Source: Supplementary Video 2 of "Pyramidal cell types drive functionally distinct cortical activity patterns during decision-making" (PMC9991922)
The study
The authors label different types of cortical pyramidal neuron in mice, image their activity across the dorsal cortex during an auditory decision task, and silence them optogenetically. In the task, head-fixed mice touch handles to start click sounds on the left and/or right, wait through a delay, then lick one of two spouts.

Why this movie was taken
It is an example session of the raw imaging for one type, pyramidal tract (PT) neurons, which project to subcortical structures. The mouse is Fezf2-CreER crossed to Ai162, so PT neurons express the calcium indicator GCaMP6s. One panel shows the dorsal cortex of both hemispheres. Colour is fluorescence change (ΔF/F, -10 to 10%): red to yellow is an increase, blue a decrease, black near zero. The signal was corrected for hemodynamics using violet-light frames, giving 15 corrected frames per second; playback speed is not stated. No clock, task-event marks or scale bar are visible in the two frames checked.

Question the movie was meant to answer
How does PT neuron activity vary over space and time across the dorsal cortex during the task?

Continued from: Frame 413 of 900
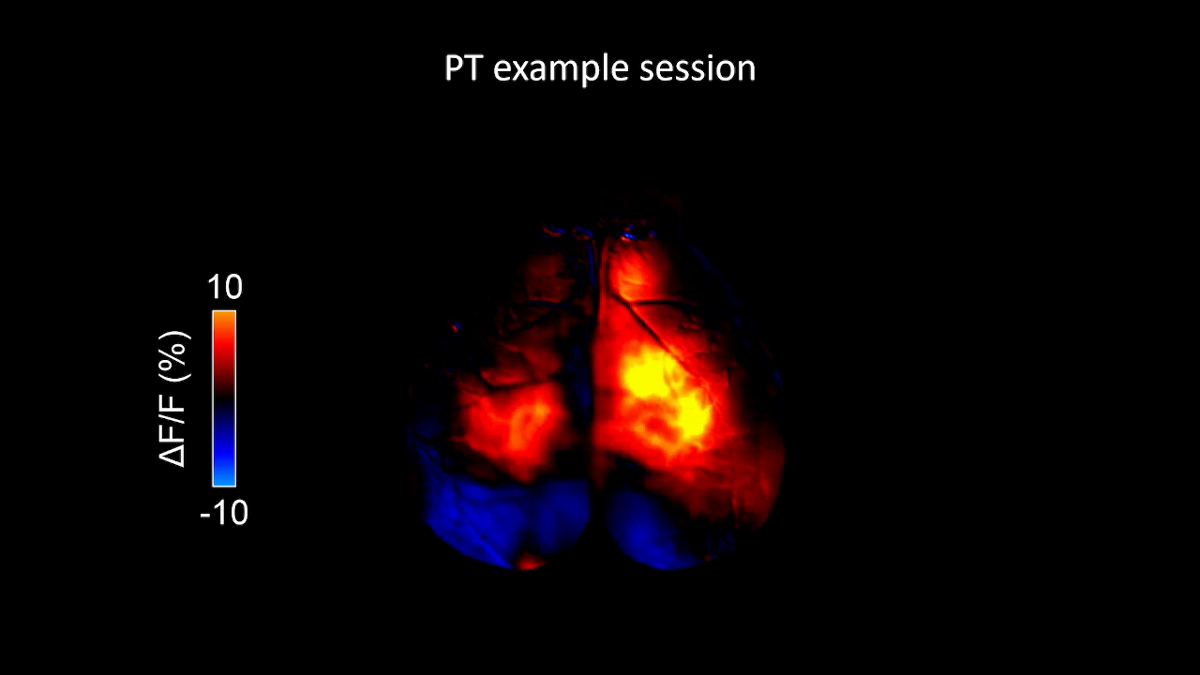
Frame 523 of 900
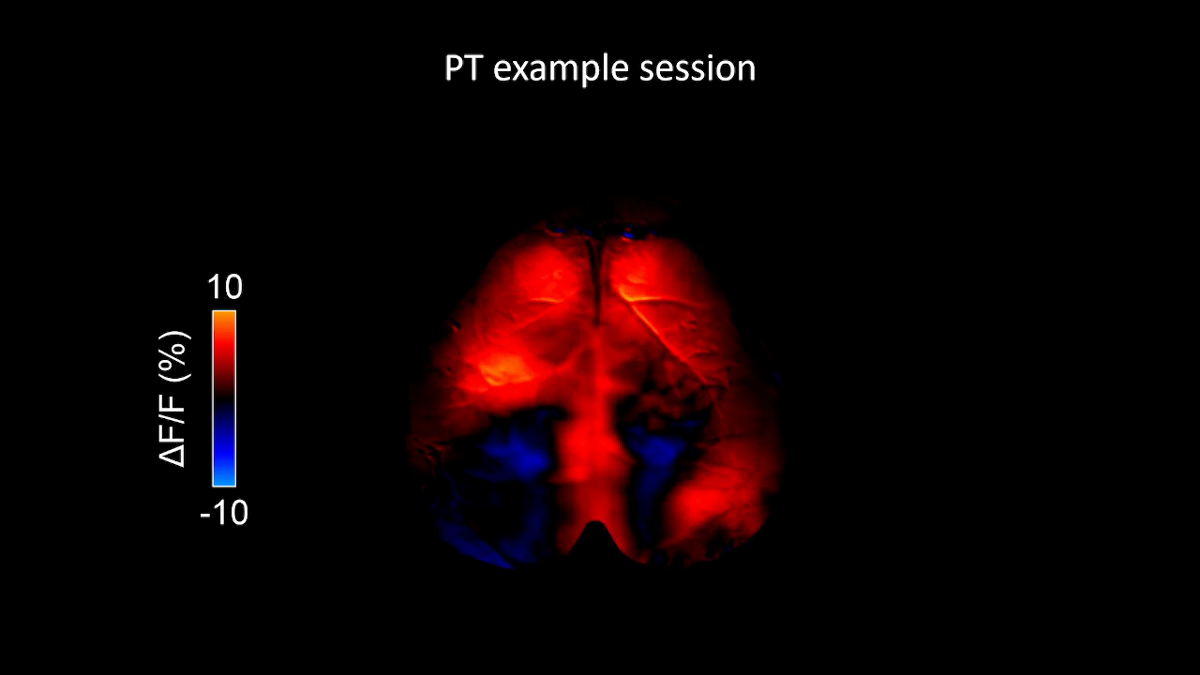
PT neurons pass from a bilateral parietal burst to a frontal-midline state. Sensorimotor-parietal cells in both hemispheres first exceed the displayed range, and visual cortex rises above baseline, most strongly posterior-laterally in the hemisphere that led, so broad drive joins the local limb-related input. Calcium then partly fades there and in visual and frontal cortex, while the parietal core of the hemisphere that had lagged stays at the top of the scale. Activity strengthens again around that core, in medial parietal, retrosplenial and visual cortex, so the weight has moved to the other side. The one-limb dominance I inferred earlier therefore did not last.

As this second burst contracts, a lateral sensorimotor patch emerges in that hemisphere and frontal cortex strengthens on both sides. Parietal cells then drop below baseline while retrosplenial, sensorimotor and frontal cells stay active, which argues against a general loss of arousal. Frontal activity finally broadens laterally, and posterior-lateral cortex recovers on the opposite side.

Two posterior bursts followed by parietal silence and frontal activity resemble the earlier sequence, suggesting a repeated trial pattern: perhaps handle contact and sensory stimulation, then holding or preparing a lick. Without event marks, this mapping remains a guess.

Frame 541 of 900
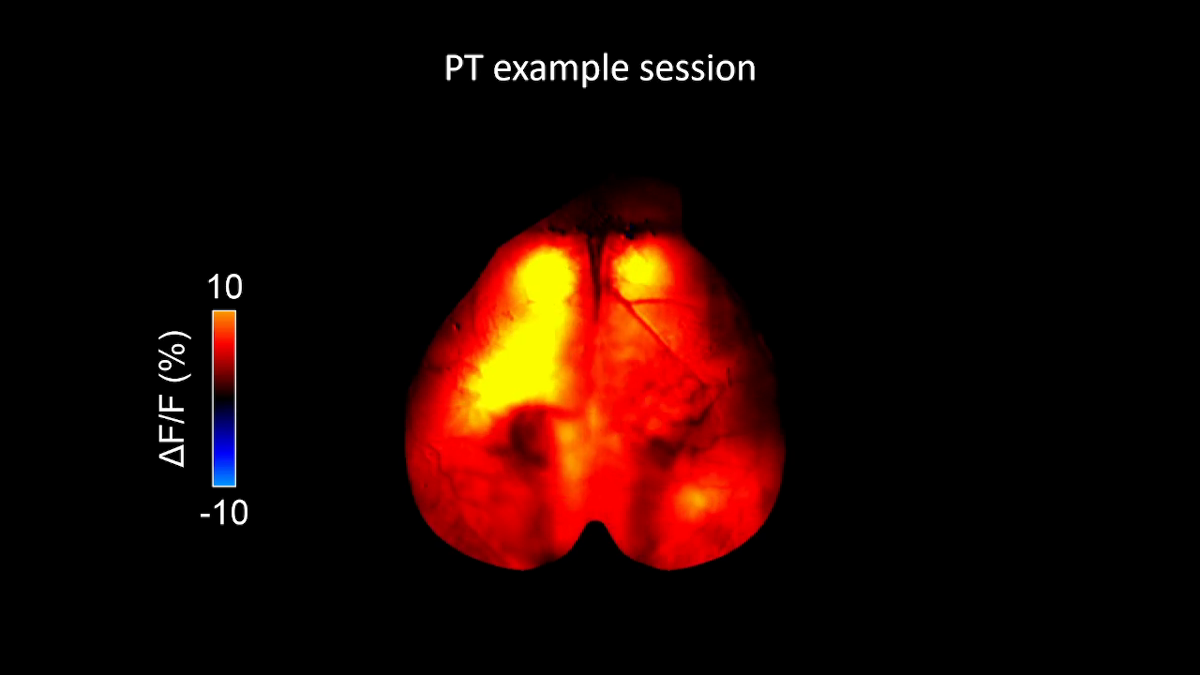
PT neurons shift from a steady frontal–midline state into a strong frontal–sensorimotor surge dominated by one hemisphere. After a brief plateau, anterolateral frontal and lateral sensorimotor cells on the side that already had the sensorimotor patch brighten together. Both foci exceed the displayed range and the cortex between them fills in last, so neighbouring motor areas seem to be recruited in place, though display saturation exaggerates their merging. The opposite frontal focus follows more weakly.

Retrosplenial cortex strengthens, and visual cortex and the parietal patches climb from below to slightly above baseline, which suggests broad movement or arousal drive beneath the focal burst. The parietal core beside the surge remains among the lowest sites, so output is still selective.

Licking, or a limb movement around the choice, would fit: PT cells here can send motor commands to the brainstem and spinal cord. The earlier sequence's frontal activity faded without such a surge, so the repeated trial pattern I proposed holds only in part.

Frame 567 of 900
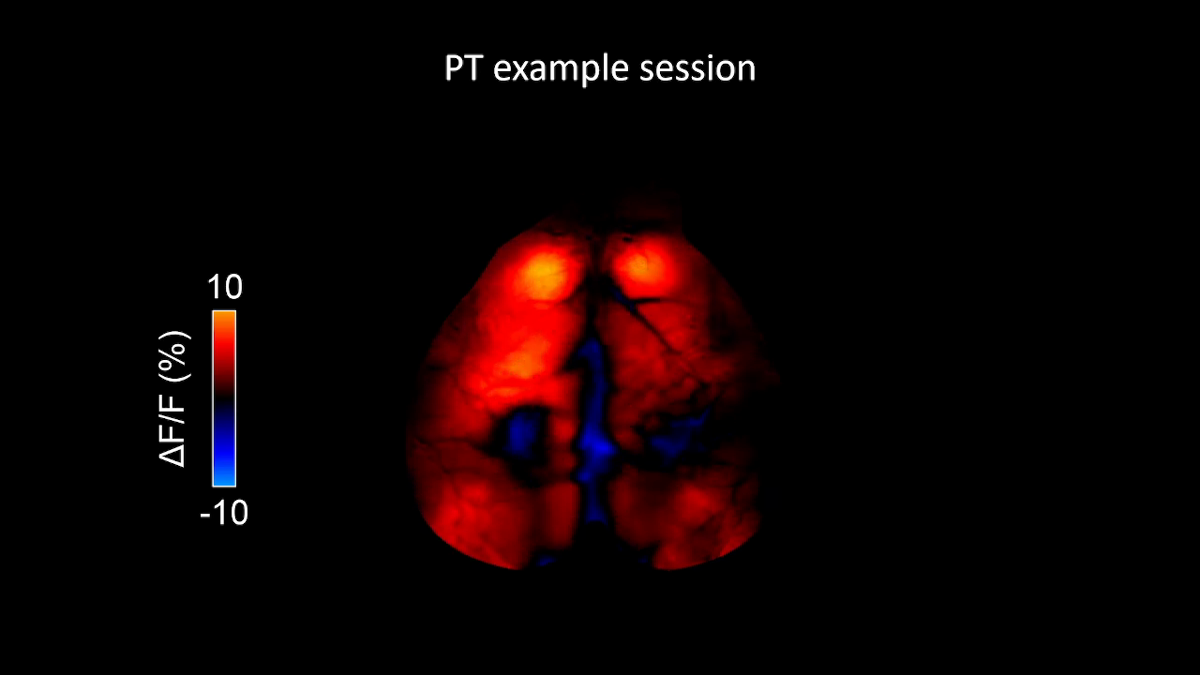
PT neurons sustain the frontal–sensorimotor surge briefly, then lose drive across most of the cortex. The opposite frontal focus first catches up and medial parietal–retrosplenial cells strengthen. After about nine frames calcium declines smoothly, as expected if firing drops and GCaMP6s clears slowly. The merged territory separates again into anterolateral frontal and sensorimotor foci, supporting neighbouring motor areas recruited in place.

The frontal foci remain strongest and become more alike across hemispheres. A movement dominated by one side may be ending while bilateral licking or its preparation continues, but this is a guess. Both parietal cores sink below baseline first among cortical areas, whereas visual cortex stays moderately positive.

The narrow midline trough is probably not PT silence: it follows the superior sagittal sinus and joining veins, while retrosplenial cortex beside it stays above baseline. Delayed blood-volume changes after the burst, incompletely corrected, could produce it, so I should read the strict midline in earlier frames more cautiously.

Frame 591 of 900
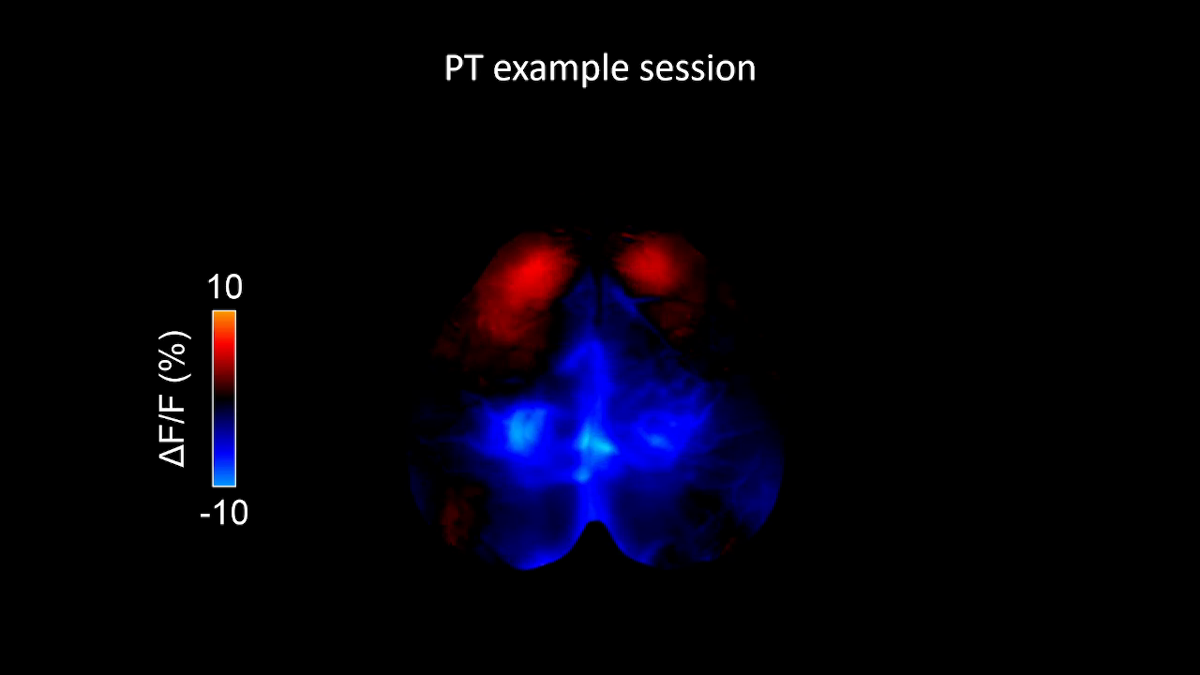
PT neurons are losing a shared drive across both hemispheres, and the regional ranking largely survives the fall. Calcium drops most quickly early in the interval, then more slowly, as expected if firing thins out and GCaMP6s clears. Retrosplenial and most visual cortex cross below baseline, with a small posterior-lateral patch holding out in the surge-dominant hemisphere. The parietal cores, already lowest, approach the bottom of the scale. Reduced movement or arousal could withdraw input this broadly.

The sensorimotor focus fades almost to baseline, while the anterolateral frontal foci stay clearly positive. Whatever limb or posture-related drive fed the surge has probably ended, and frontal cells may still be supporting licking or its preparation.

This end state resembles the one before the earlier probable trial join, which strengthens the repeated trial pattern that the surge had weakened. The midline trough deepens alongside neighbouring cortex, so delayed blood-volume change alone, which I favoured earlier, need not explain its growth.

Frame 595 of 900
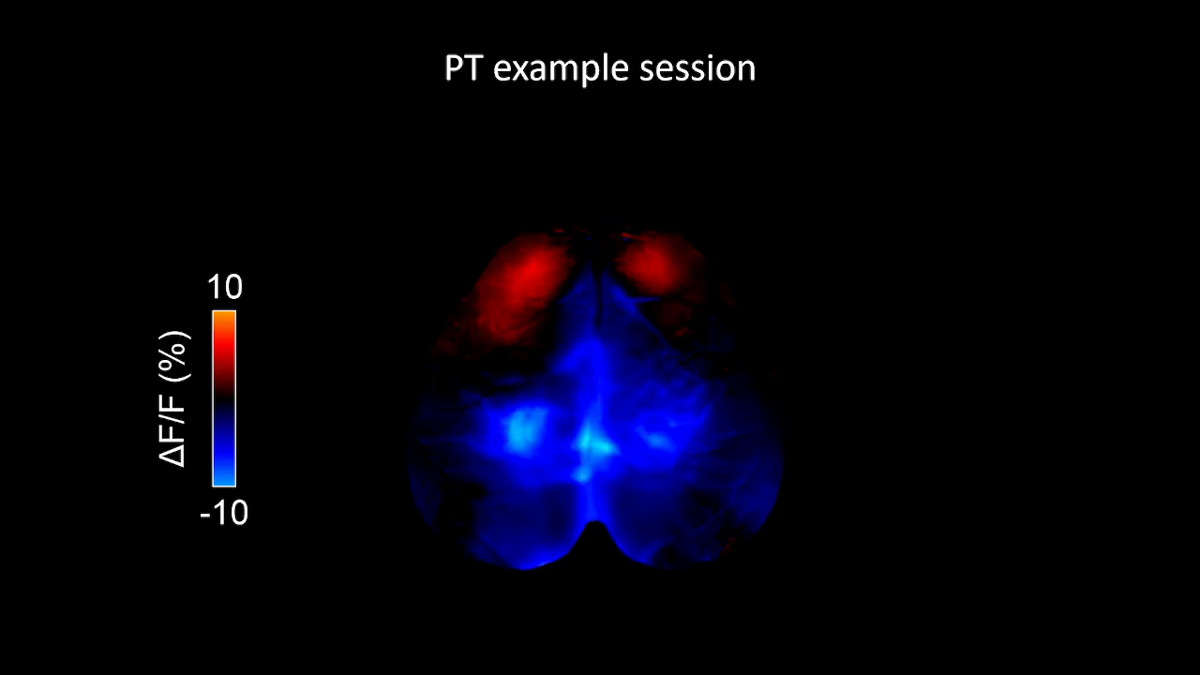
PT neurons are settling into the low state rather than losing drive everywhere at the same rate. Over these four frames the parietal cores and medial parietal–retrosplenial cortex barely change, so the decline there has nearly levelled off, as expected once firing is sparse and most of the earlier GCaMP6s signal has cleared.

What still falls is the leftover activity. The posterior-lateral patch in the surge-dominant hemisphere slips steadily from just above baseline to about zero, and the faint sensorimotor remnant behind the frontal focus retreats on the same side. Their late loss probably reflects the last of the movement-related or sensory input draining away.

Anterolateral frontal PT cells dim only slightly and stay positive on both sides, still more broadly in the surge-dominant hemisphere. Because they outlast the other areas, some continuing drive is likely, perhaps for licking or holding a choice, although slow indicator decay from a stronger starting level could also contribute.

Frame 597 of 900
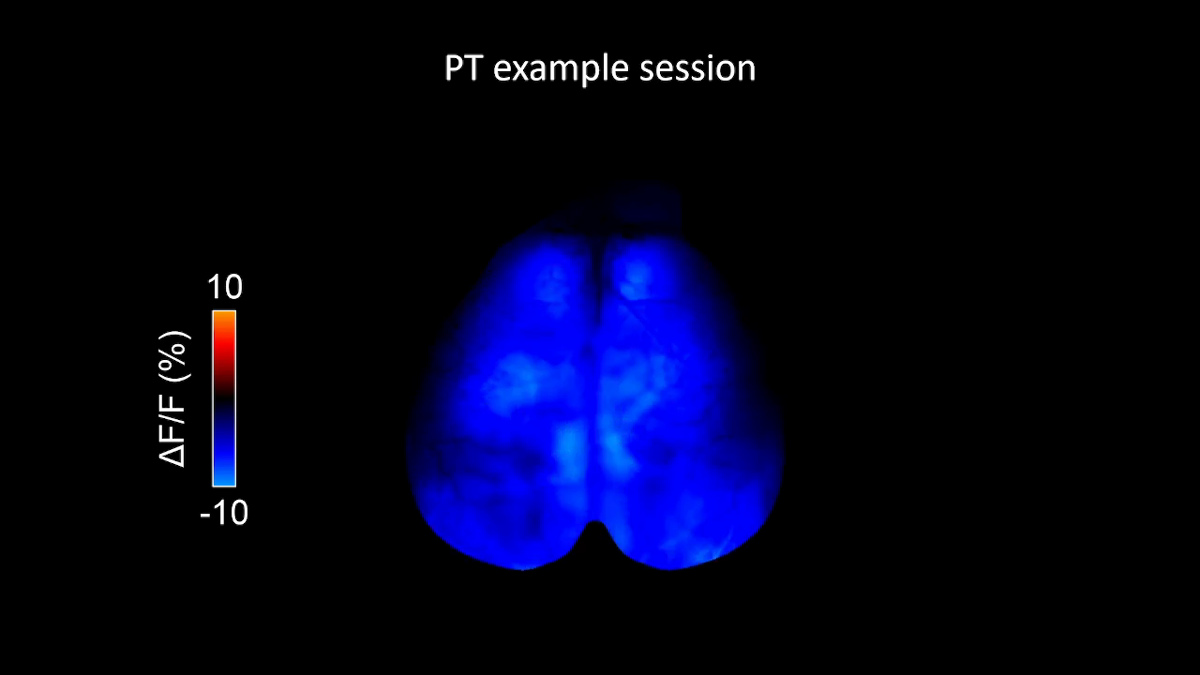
PT neurons probably did not undergo this change in real time; the movie most likely joins to another trial here. Within one frame the anterolateral frontal areas go from clearly positive to well below baseline, faster than GCaMP6s can clear calcium, and the new state then holds. Meanwhile the old parietal core and medial parietal focus become less negative, so a uniform offset cannot explain the switch. As at the earlier probable join, even the area ahead of the cortex turns slightly negative, so an offset may exaggerate the low.

This trial seems to open with PT calcium low and fairly symmetrical, deepest in paired retrosplenial strips, sensorimotor–parietal patches and small frontal sites. That would fit a quiet animal between actions, though depth alone does not prove sparse firing.

The midline vein is now less negative than its flanks, so the previous deep trough was not a fixed vessel artefact. Whether frontal drive would have continued remains untested.

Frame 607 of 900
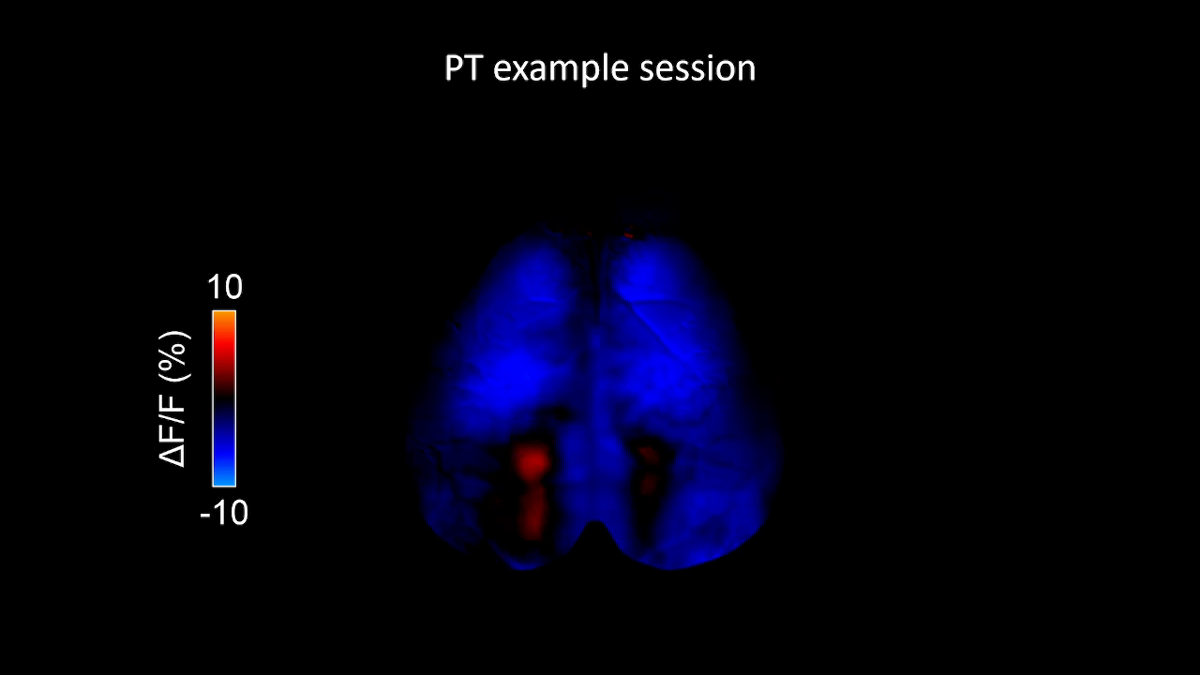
PT neurons in two small posterior–medial areas of each hemisphere are being recruited while most of the cortex stays below baseline. Their position fits medial higher visual areas and adjoining posterior parietal cortex. They brighten in place from sites that were already less depressed, first and more strongly in one hemisphere; the counterparts turn positive only near the end. Shared borders between active and quiet tissue suggest targeted input, perhaps visual, self-motion or task-related, but the clicks cannot be identified without event marks.

A weaker rise spans the cortex, and the retrosplenial strips recover from deepest to moderate lows. The sensorimotor–parietal and frontal areas lag and are now the lowest. The area ahead of the cortex also returns toward zero, so a fading offset may supply some of this broad rise, but not the focal responses. Sharper vessel and frontal-margin edges suggest brain motion, so the animal may be starting to move. Unlike the earlier recovery, this one begins in visual–parietal rather than sensorimotor cortex, so trial openings are not identical.

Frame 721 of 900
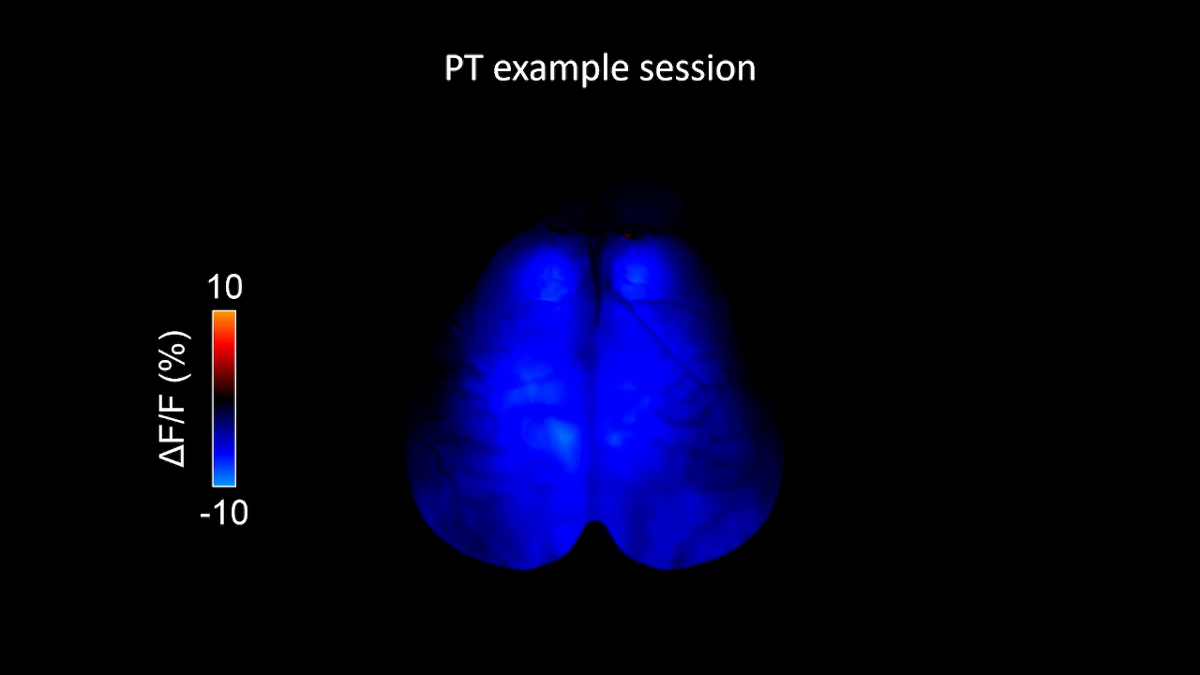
PT neurons in visual cortex fire in a one-sided burst, then fall quiet, while sensorimotor and frontal PT cells stay below baseline throughout. In the leading hemisphere the response widens from the two medial foci across most of visual cortex; in the other it stays mainly a medial strip. Visual PT cells can send such signals to the superior colliculus, so uneven visual input or an eye movement is possible, but this is a guess. Because no sensorimotor burst follows, my suggestion that the animal was starting a movement looks weaker.

Parietal-side visual areas fade first and posterior visual cortex last, over many more frames than GCaMP6s decay alone should need, so firing probably dwindles rather than stopping at once. Retrosplenial and parietal cortex meanwhile sink, with frontal foci deepening too, then roughly level off, with slight recovery medially in the opposite hemisphere. This resembles the earlier low state and would fit a quiet animal, though the area ahead of cortex also turns negative, so an offset may exaggerate it.

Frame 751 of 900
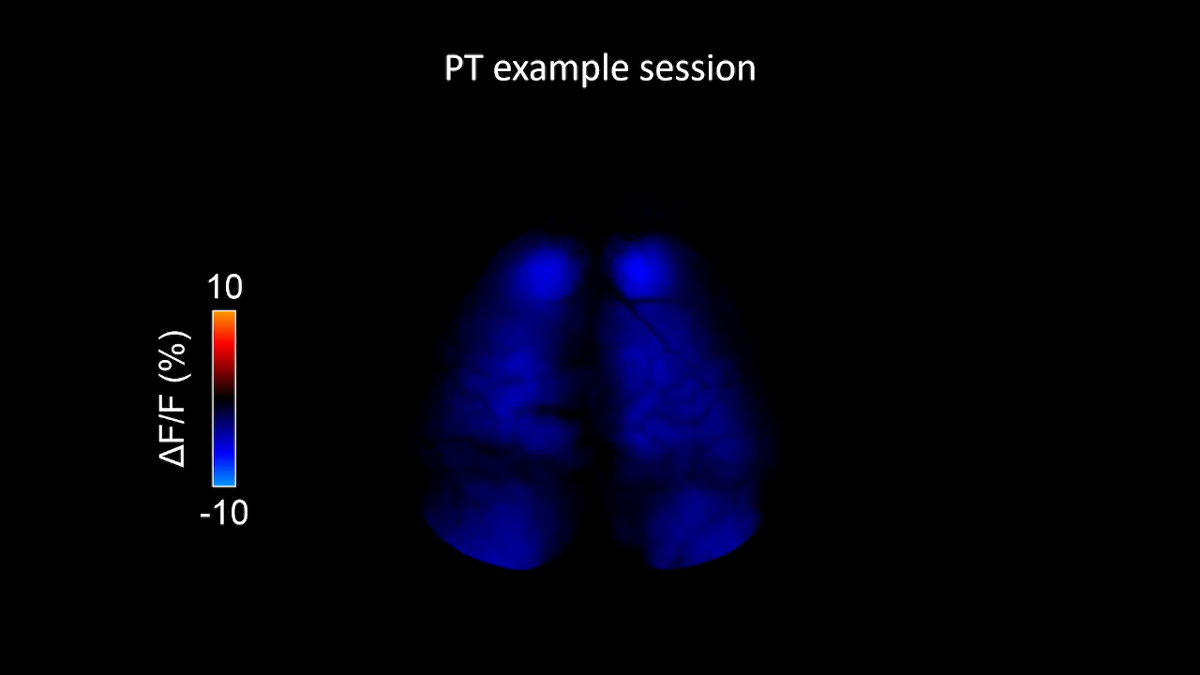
PT neurons are regaining drive across both hemispheres, slowly at first and then faster over roughly the last ten to fifteen frames, although no area has clearly risen above baseline. The change is continuous, so it needs no trial join. Medial parietal and retrosplenial cells gain most: the deepest focus, in the more depressed hemisphere, shrinks in place and is lost, and tissue beside the midline climbs to near zero, as does a band in front of visual cortex. Anterolateral frontal foci recover less and are now the lowest sites on both sides. This reordering argues against a uniform offset, though the area ahead of cortex also returns to zero, so a fading offset may contribute.

Rising arousal or the start of movement could supply this broad input, with posterior-medial areas favoured and frontal output not yet engaged. The near-zero midline and narrow transverse streak may partly reflect vessels, so residual blood-volume change could exaggerate the medial recovery.

